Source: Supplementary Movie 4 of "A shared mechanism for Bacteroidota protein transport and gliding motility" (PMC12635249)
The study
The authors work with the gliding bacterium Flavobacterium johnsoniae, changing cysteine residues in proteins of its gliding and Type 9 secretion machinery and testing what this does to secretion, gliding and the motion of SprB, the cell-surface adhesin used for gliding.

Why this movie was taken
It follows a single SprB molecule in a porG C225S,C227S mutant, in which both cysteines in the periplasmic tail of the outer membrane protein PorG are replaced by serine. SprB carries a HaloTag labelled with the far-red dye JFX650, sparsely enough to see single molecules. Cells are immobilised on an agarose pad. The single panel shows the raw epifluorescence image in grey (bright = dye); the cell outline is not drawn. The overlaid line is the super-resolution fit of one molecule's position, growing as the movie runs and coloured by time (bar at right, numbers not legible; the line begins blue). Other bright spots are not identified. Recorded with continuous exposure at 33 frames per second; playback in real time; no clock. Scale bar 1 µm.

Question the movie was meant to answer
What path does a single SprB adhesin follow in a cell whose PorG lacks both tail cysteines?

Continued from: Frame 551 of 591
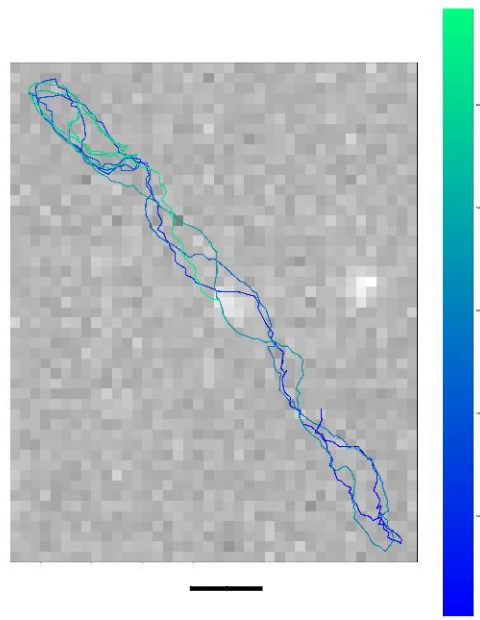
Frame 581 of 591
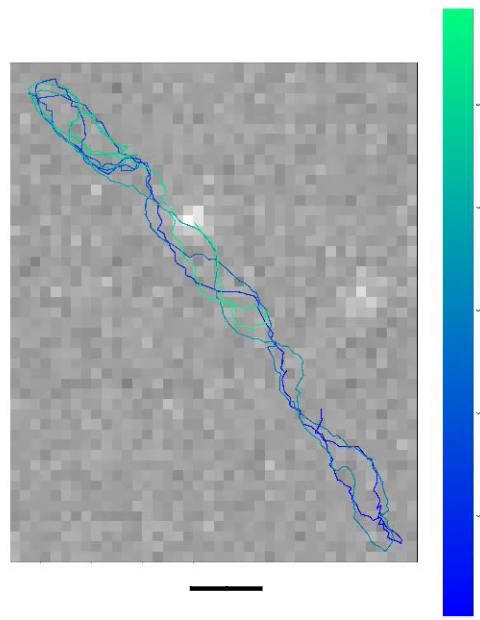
The SprB adhesin abandons its trip toward the first pole, makes a tight turn at mid-cell and is driven back toward the second pole. It crosses to the opposite edge, turns about 3.5 µm short of the first pole, recrosses, and then heads back, covering roughly 3 µm in 0.9 s, near 3.2 µm/s. The spot is dim during the recrossing, so that part is less certain, but the sustained run afterwards confirms the reversal.

Reversal is therefore not confined to the poles or their vicinity, as I had suspected. SprB turns just short of where earlier strands converge, as near the second pole, so the carrier may switch between oppositely moving strands wherever they meet. A local change of drive remains possible.

On leaving, SprB stays within about 0.1 µm of the strand used on its previous trip to this pole, in the same direction. This restores some support for persistent, directional strands, working without PorG's tail cysteines.

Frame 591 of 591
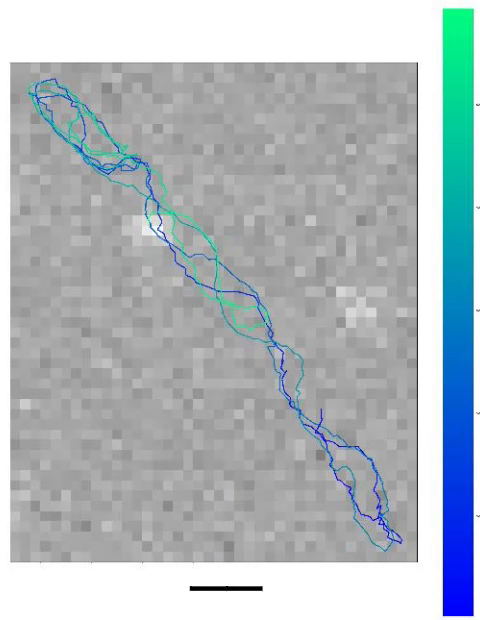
The SprB adhesin stops following its previous route to the second pole just where several strands converge. It crosses to the opposite edge of the cell, then appears to start back toward mid-cell. The crossing covers about 0.6 µm in 0.2 s, near 2.8 µm/s, so its drive is still strong. The turn, about 2.4 µm from the pole, rests on a shift of only 0.15 to 0.2 µm in the last few frames and is tentative. If real, it again fits a carrier switching strands where they meet, though a local change of drive would look similar.

SprB is still fluorescent when the movie ends after about 18 s. In this cell, PorG without its tail cysteines supports rapid, motor-like transport along a winding, branching path, with turns at both poles and between them. The movie does not establish a fixed one-way loop. Five clear turns away from the poles in 18 s far exceed the roughly 0.07 per minute reported for wild-type SprB (PMC9870892), so the mutation may make reversal more likely. A single molecule, perhaps chosen because it reverses, cannot prove it.

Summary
SprB is a gliding adhesin carried along the surface of *F. johnsoniae*. From other work, GldL-GldM motors in the inner membrane are thought to use the proton gradient to push carriers beneath the outer membrane. Here one SprB molecule, in a cell whose PorG lacks both tail cysteines, stays in motion for about 18 s.

It turns at one end of its route, presumably a pole, at 0.9 s and reaches the other end, about 8 µm away, at 4.5 s. It reverses 1.7 µm short of leaving that end (5.3 s), touches the pole again at 6.0 s, then travels the whole length to the first pole (9.3 s) and back (12.7 s). It then circuits within 1.6 µm of the second pole until 15.3 s, runs to mid-cell, reverses at 17.0 s, and is probably turning again as the movie ends.

Speed along the path averages about 2.7 µm/s, with brief lulls near turns, close to the 2.1 ± 0.6 µm/s published for SprB on normal-length cells (PMC9870892). The route weaves from side to side, as a path winding around a rod would.

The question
The movie answers the question clearly for the projected path of this molecule, and only partly for the underlying track. SprB follows a long, winding, repeatedly crossing route, with turns at both poles (frames 31, 149, 198, 308, 419 and 467) and reversals short of them (frames 174, 442, 489, 504 and 560, and tentatively 588). The sustained, fast runs show that PorG's tail cysteines are not strictly required for SprB transport.

A helix is the best fit, but the cell outline and depth are missing, so near and far faces cannot be separated. A fixed one-way loop is not established. One molecule also hides the population: in the study's wide-field movies, which I measured in one field per strain, about a quarter of on-cell SprB tracking was faster than 1 µm/s in this double mutant, against about two thirds in cells with unmutated *porG* and almost none without PorG. The molecules that do move are as fast as in cells with unmutated *porG*. The mutation therefore seems to reduce how many adhesins move rather than how fast.

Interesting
SprB reverses away from the poles at least five times in 18 s, mostly where strands converge. Wild-type SprB does so only about 0.07 times per minute in other work, which attributes it to a shift between parallel rails (PMC9870892). Loss of the cysteines may make carriers switch strands or reverse more readily, but this molecule may have been chosen because it reverses, and that study used antibody labelling on gliding cells. I am confident of the turns but unsure of the cause. Three-dimensional tracking of many molecules, in wild type and mutant, would compare their frequency.

Mid-cell routes differ between trips, while those near the second pole repeat more closely. The cell may roll under one fixed helix, or several strands may exist. My confidence is moderate. Tracking SprB together with a fixed mark on the cell surface would separate these.

The second spot stays fluorescent off the track, wandering within a region about 1.8 by 0.7 µm without long runs. It could be SprB on another cell, uncoupled from its carrier, or simply stray dye. The mutant field contains many slow spots on cells, which makes uncoupled SprB plausible, but my confidence is low. Imaging cell outlines, with a strain lacking HaloTag given the dye, would tell.

